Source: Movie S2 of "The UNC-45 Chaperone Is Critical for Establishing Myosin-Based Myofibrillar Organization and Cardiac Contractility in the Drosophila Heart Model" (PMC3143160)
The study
The authors use RNAi to lower UNC-45, a chaperone that acts on muscle myosin, in the fly heart, film the beating heart with a high-speed camera at different life stages, and measure how it contracts. The fly heart is a tube with a single layer of contractile muscle cells.

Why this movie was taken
It compares hearts at the young (white) pupa stage. Two clips play one after the other, each given as 10 s: first "Control Pupa", then "unc-45 KD Pupa" (KD = knockdown; in this paper the heart driver Hand-Gal4 with UAS-unc-45-RNAi; controls carry the driver without the RNAi). They are different animals. Pupae were filmed without dissection. The picture is greyscale with no fluorescent marker described, so motion is the readout. A vertical 100 µm scale bar is at the left of each clip. No clock is printed; the camera recorded at up to 200 frames/s, but the movie's own frame interval is not stated.

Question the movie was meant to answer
Does lowering UNC-45 in the heart change how the heart beats at the young pupal stage, compared with control?

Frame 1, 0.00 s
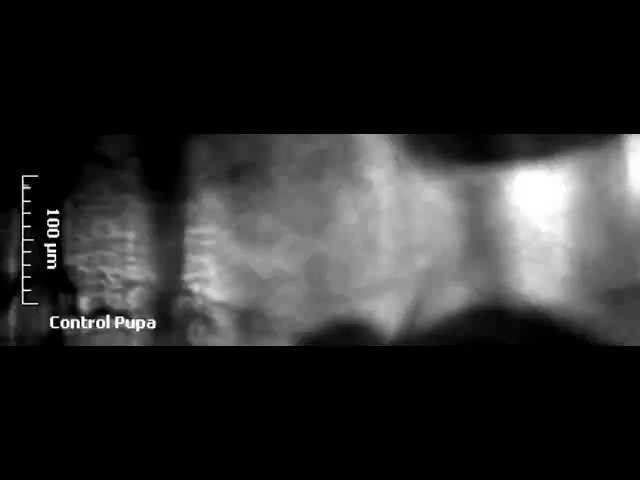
The pupal heart is a tube of hemolymph-pumping muscle running along the dorsal midline, its wall a single layer of cardiomyocytes. In flies generally, the beat arises within the muscle itself: calcium lets myosin pull on actin, largely circular myofibrils narrow the lumen, and relaxation, helped by elastic recoil and the pull of the alary muscles, reopens it so hemolymph can enter through the ostia. At the white pupa stage the animal has just formed its puparium, so the heart is still essentially the larval one, before most metamorphic remodelling.

UNC-45 helps the myosin motor domain fold and stay functional. Too little should leave fewer working motors and weaker thick filaments, so the knockdown tests whether the wall can still shorten fully and rhythmically. This control animal supplies the baseline.

The animal is intact, so we look through cuticle and surrounding tissue, and the cardiac wall is not sharply resolved. The heart probably runs lengthwise through the pale tissue that narrows to roughly 100 µm between two dark masses, perhaps fat body; the fine ridges at the other end are probably cuticle, not sarcomeres. One still cannot show whether the heart is contracted or relaxed; repeated inward movement of its edges will have to reveal that.

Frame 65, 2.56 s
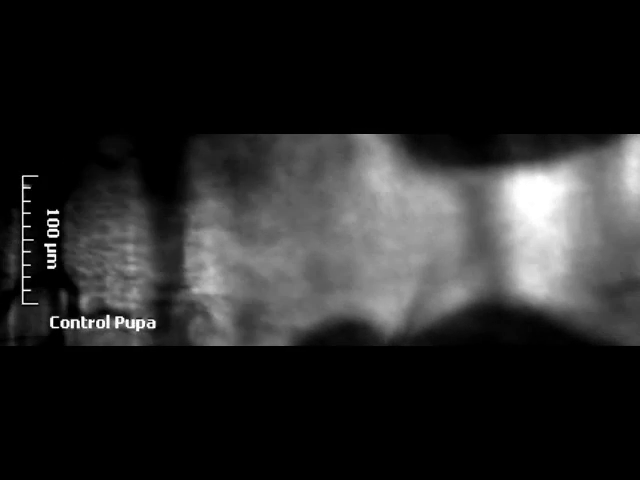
The control heart beats steadily, with five contractions starting near 0.27, 0.81, 1.33, 1.83 and 2.35 s, about half a second apart. In each one, two dark boundaries running lengthwise sweep inward from opposite sides, from roughly 110 to 130 µm apart to roughly 55 to 60 µm. They are almost certainly the two side walls of the tube. The paired lines near 0.4 s are therefore the walls in systole, and by 0.8 s the tube has refilled and rested wide.

The cardiomyocytes narrow the tube over about 0.15 s, let it reopen over about 0.1 s, then rest for about a quarter of a second, time for hemolymph to enter. Losing about half the projected width on every beat means control myosin shortens the circular fibres strongly.

The ridged surface bunches with each contraction, so it is less rigid than it first looked. It is probably soft tissue or flexible cuticle tugged by the heart below.

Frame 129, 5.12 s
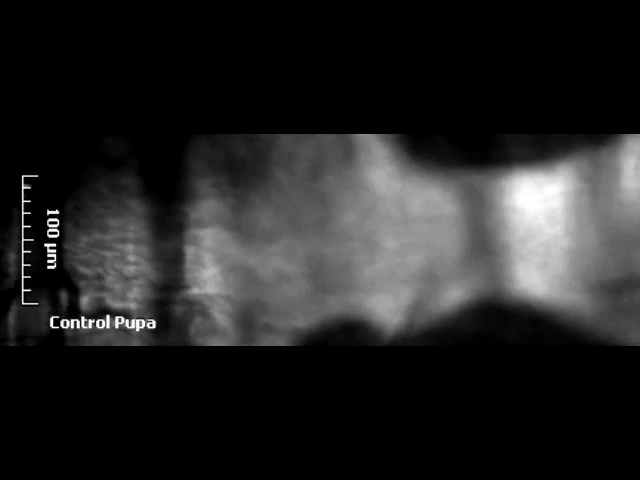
The control heart keeps its rhythm, contracting five more times, from about 2.88, 3.39, 3.90, 4.40 and 4.91 s. The intervals stay at 0.50 to 0.52 s, within what frames 0.04 s apart can resolve, so the beat is regular at almost two per second. The paired lines at 3.00 s are again the walls in systole; by 3.40 s the tube has already reopened and the next beat is starting.

The contraction is not quite simultaneous along the tube. The walls begin to close near the ridged end and reach their narrowest point there about 0.05 s before the stretch nearer the two dark masses, which also reopens later. That fits a fast wave travelling along the cardiomyocytes and pushing hemolymph ahead of it. In fly larvae the usual wave starts at the posterior end (PMC3003684), so the ridged end is probably posterior, although nothing in view identifies it.

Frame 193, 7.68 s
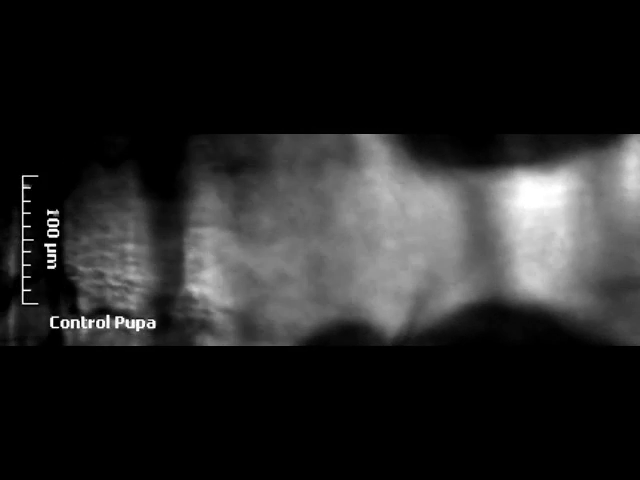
The control heart contracts five more times, starting near 5.43, 5.93, 6.44, 6.94 and 7.45 s, with no missed or extra beat. The paired lines at 5.56 s mark systole, and the tube has reopened well before 5.96 s, where the next contraction is just beginning.

The flanking masses move apart at that early moment. Their gap rests at about 107 to 110 µm, widens by roughly 8 to 10 µm as each contraction starts, and returns within about 0.15 s. So their outward step at 5.96 s belongs to the start of systole, not to relaxation, and by 6.84 s, between beats, they are back at rest.

Because the walls near the ridged end close first, the simplest guess is that hemolymph squeezed from there briefly distends the stretch between the masses before its own cardiomyocytes close. Tissue shifting as the heart pulls on its attachments could do the same. The ridged tissue bunches with each beat, as repeated cardiac tugs would produce.

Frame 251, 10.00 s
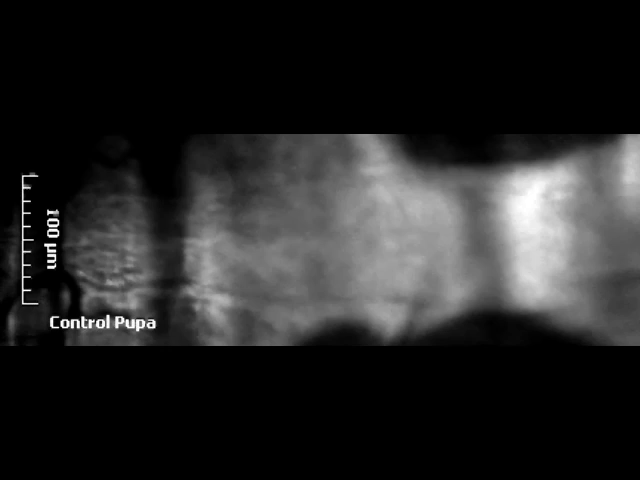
The control heart holds its rhythm to the end of the clip, contracting from about 7.95, 8.46, 8.95 and 9.44 s and starting again at 9.94 s. The lines at 8.08 and 9.60 s are the walls in systole, with complete beats in between.

At 8.44 s the next contraction is about to begin, and at 10.00 s one has just begun: the flanking masses are pushed apart as at earlier beat starts. The fainter line lying about 15 µm outside its 9.60 s position fits the wall caught on its way in, not recoiling.

This animal therefore began 20 contractions in 10 s, about 1.96 per second, with intervals of 0.49 to 0.55 s. Larval hearts elsewhere averaged about 154 beats per minute in ten-second counts (PMC3003684), so this is a similar range. The wall narrows by a similar amount from beat to beat, with no pause or double beat. That is the baseline: a steady pacemaker and strong, repeatable shortening by cardiac myosin.

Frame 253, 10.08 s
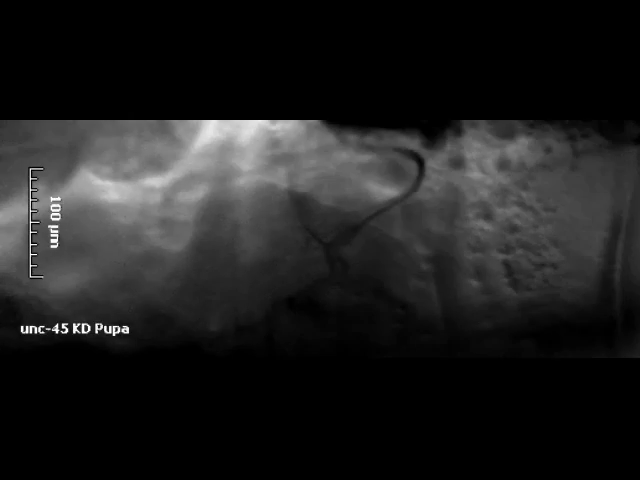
The movie has now switched to a different animal, in which the heart should carry less UNC-45, so none of the change from the control is a heart changing over time. With less chaperone, more myosin heads would be expected to misfold or be lost, leaving the cardiomyocytes less force, but these first moments cannot test that.

The heart wall is not clearly outlined in this view. The dark, curved, forked tube is probably a trachea, its gas filling bending light strongly; the pale lobes may be fat body, and the pitted area probably cuticle or epidermis. Over 0.04 s the outer bend of the tube moves about 6 µm, mainly inward across the body, while the fork moves only about 1 µm. A shift that fast and that local could be the start of a cardiac contraction tugging the trachea; body-wall muscle could do the same, and one movement alone cannot show rhythm. The bend against its steadier fork should help separate local pulling from whole-body movement.

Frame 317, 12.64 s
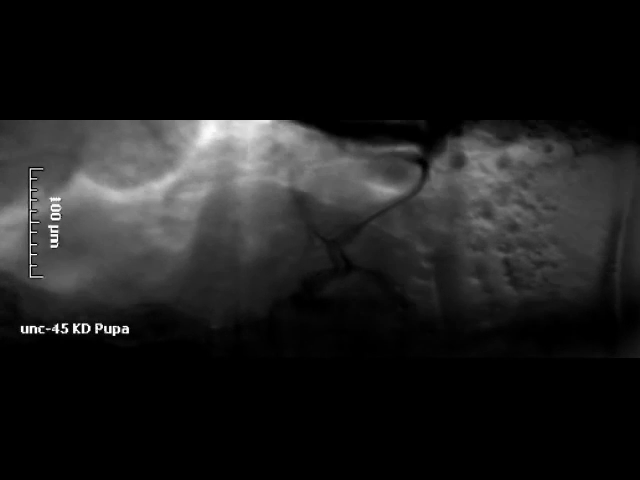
The knockdown heart is beating: the tissue around it is pulled inward six times, from about 10.11, 10.50, 10.93, 11.35, 11.78 and 12.21 s, roughly 0.42 s apart. In each beat the pale lobe and the dark edge beside the tracheal bend move inward on one flank by about 7 to 9 µm, while the dark arch on the opposite flank moves toward the fork. The bend swings by up to about 9 µm, yet the fork moves less than 2 µm and the pitted surface hardly at all, so this is neither camera nor whole-body movement.

The inward pull takes about 0.1 s and the return is slower, lasting most of the rest of the cycle, as elastic recoil after a muscle twitch would. The arch shows in contraction and fades in relaxation, already near 10.2 s.

A slower inward drift of the same flank, about 10 µm in all, lies underneath and probably reflects body-wall tension or hemolymph. Less UNC-45 has not stopped cardiac myosin from contracting, but the wall is too faint to measure how fully it narrows.

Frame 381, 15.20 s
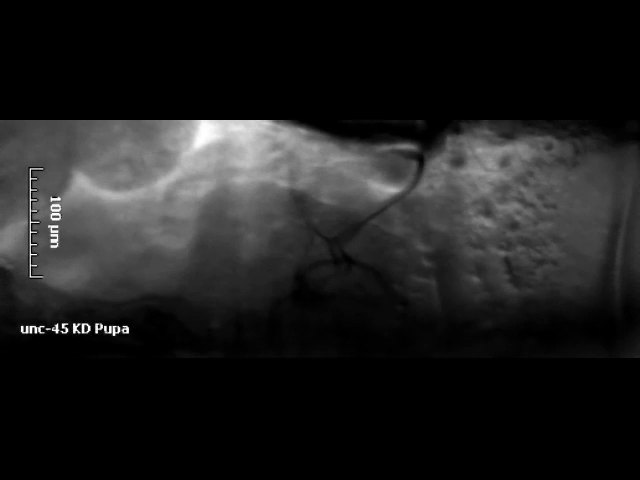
The knockdown heart keeps beating regularly, with six contractions starting near 12.65, 13.09, 13.53, 13.95, 14.40 and 14.83 s, about 0.44 s apart and without a pause. The tracheal bend swings by about 7 µm and the far pale lobe by about 5 µm in each beat, while the fork moves about 2 µm. The bend's retreat between 13.08 and 13.48 s is one moment in this cycle; it had swung inward and begun returning in between. Distant sites move together because one organ tugs them, perhaps through alary muscles, which in larvae run between heart and body wall and loop around tracheal branches (PMC10822924).

The slow drift on the bend's flank eases through this interval, so the beat now rides on a nearly steady baseline. The pacemaker in this animal is therefore working, and enough myosin remains to move neighbouring tissue at each beat. Displaced neighbours do not report wall shortening directly, so weaker contraction is not excluded.

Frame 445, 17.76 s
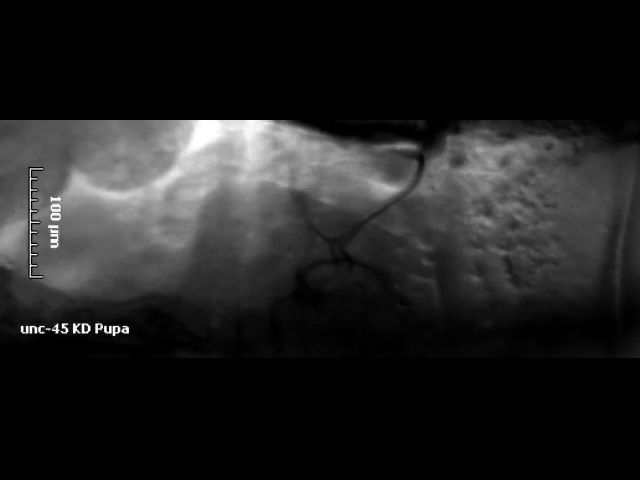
The knockdown heart contracts six more times, from about 15.27, 15.70, 16.14, 16.56, 17.00 and 17.42 s, holding an interval of about 0.43 s. The tracheal bend is not still: it swings about 7 µm per beat and returns, the lobe moves about 6 µm, and the arch on the opposite flank moves about 6 µm toward the fork, while the pitted surface stays fixed. Opposite flanks closing together is what a narrowing tube between them would cause.

The pale tissue around the lobe also brightens gradually from about 16.5 s. That change spans several beats, so it is not a contraction; a shift in tissue depth or light transmission is likely.

The beat persists at this stage probably because knockdown is incomplete or because myosin folded earlier is still assembled in the thick filaments. The movie cannot tell these apart. It shows rhythmic contraction, and it leaves the strength of each contraction open.

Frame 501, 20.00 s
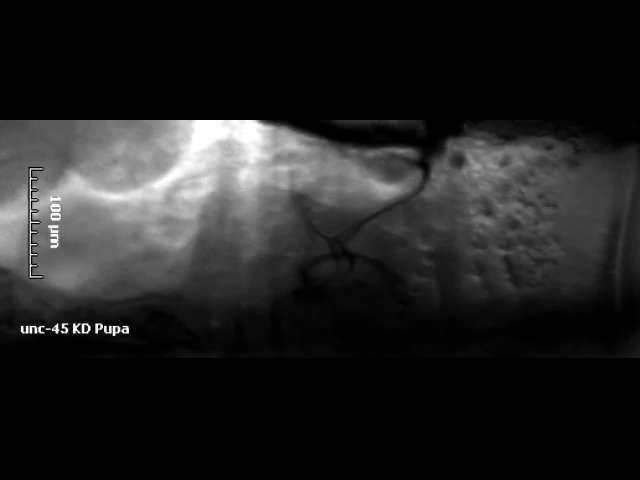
The knockdown heart beats to the end of the clip, contracting from about 17.86, 18.28, 18.71, 19.13 and 19.56 s, with another contraction just beginning at 19.99 s. The tracheal bend swings roughly 7 µm and back with each one, so its displacement between 18.5 and 19.2 s is part of the cycle and does not last. The lobe moves about 5 to 6 µm per beat, and the fork about 2 µm.

The lobe border and nearby tissue dim toward 19.2 s and brighten again by 20 s with little lasting change of position. That slow change is probably depth or light transmission, not contraction.

In all, this animal began 24 contractions in about 10 s, 2.3 per second, with intervals of 0.39 to 0.45 s and no pause. Lower UNC-45 therefore has not produced arrest or obvious arrhythmia here. Rate is a poor guide to force: tropomyosin-mutant larvae beat at rates similar to controls although their hearts shorten less (PMC3003684). With the wall indistinct, weaker shortening in this animal remains possible.

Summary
The fly heart is a muscular tube whose cardiomyocytes shorten as myosin pulls on actin, then reopen by elastic recoil and alary muscle tension. UNC-45 helps myosin fold and stay functional, so losing it should cost the wall force. In the control (0 to 10 s) the heart contracts 20 times, about 1.96 per second, at intervals of 0.49 to 0.55 s. Two lengthwise boundaries, almost certainly the side walls, close from roughly 110 to 130 µm apart to 55 to 60 µm, so the tube loses about half its projected width. Closure takes about 0.15 s, reopening about 0.1 s, and the tube then rests wide. It closes slightly earlier near the ridged end, as a travelling wave would.

The knockdown clip (from about 10.04 s) shows another animal, and its heart also beats: 24 contractions begin, 2.3 per second, at intervals of 0.39 to 0.45 s without a pause. Tissue on opposite flanks, including the presumed tracheal bend, is pulled inward by several micrometres each time and returns more slowly, while the pitted surface stays still. A slower drift in the first 3 to 4 s and gradual brightness changes lie on top of the beat. The knockdown wall is only faintly seen.

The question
The movie answers the part about rhythm. At the young pupal stage both hearts beat throughout and regularly, so lower UNC-45 has caused neither arrest nor visible arrhythmia in this animal. The knockdown beats about 18% faster (2.3 against 1.96 per second), but with one animal per condition this could be ordinary variation. The part about strength stays open. Control walls can be measured, whereas the knockdown beat is read mainly from displaced neighbouring tissue, and the views differ, so fractional shortening cannot be compared. Reduced contraction with a normal rate remains possible; tropomyosin-mutant larvae show that combination (PMC3003684). The rates assume real-time playback, which the stated 10 s per clip supports.

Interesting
First, the knockdown heart is regular here (10.11 to 19.99 s), whereas the adult knockdown heart in the same study's Movie S1 contracts in irregular bouts separated by pauses of several seconds. The defect may build up later, as metamorphosis or use demands new myosin. Confidence is high for the rhythms, low for the cause. Filming the same animals from pupa to adult, with UNC-45 and myosin levels measured, would test it.

Second, in the control the flanking masses move apart by 8 to 10 µm as each contraction starts (for example 5.96 and 10.00 s), before returning. Hemolymph pushed ahead of the wave may briefly distend the stretch between them. Confidence is high for the timing, moderate for the cause; tracking particles in the hemolymph with a labelled wall would decide.

Third, the knockdown tracheal bend swings about 7 to 9 µm per beat while its fork moves 2 µm or less. The heart may pull it through alary muscles, which loop around tracheal branches in larvae (PMC10822924). Confidence in the movement is high, in the link low; cutting alary muscles while filming would test it.

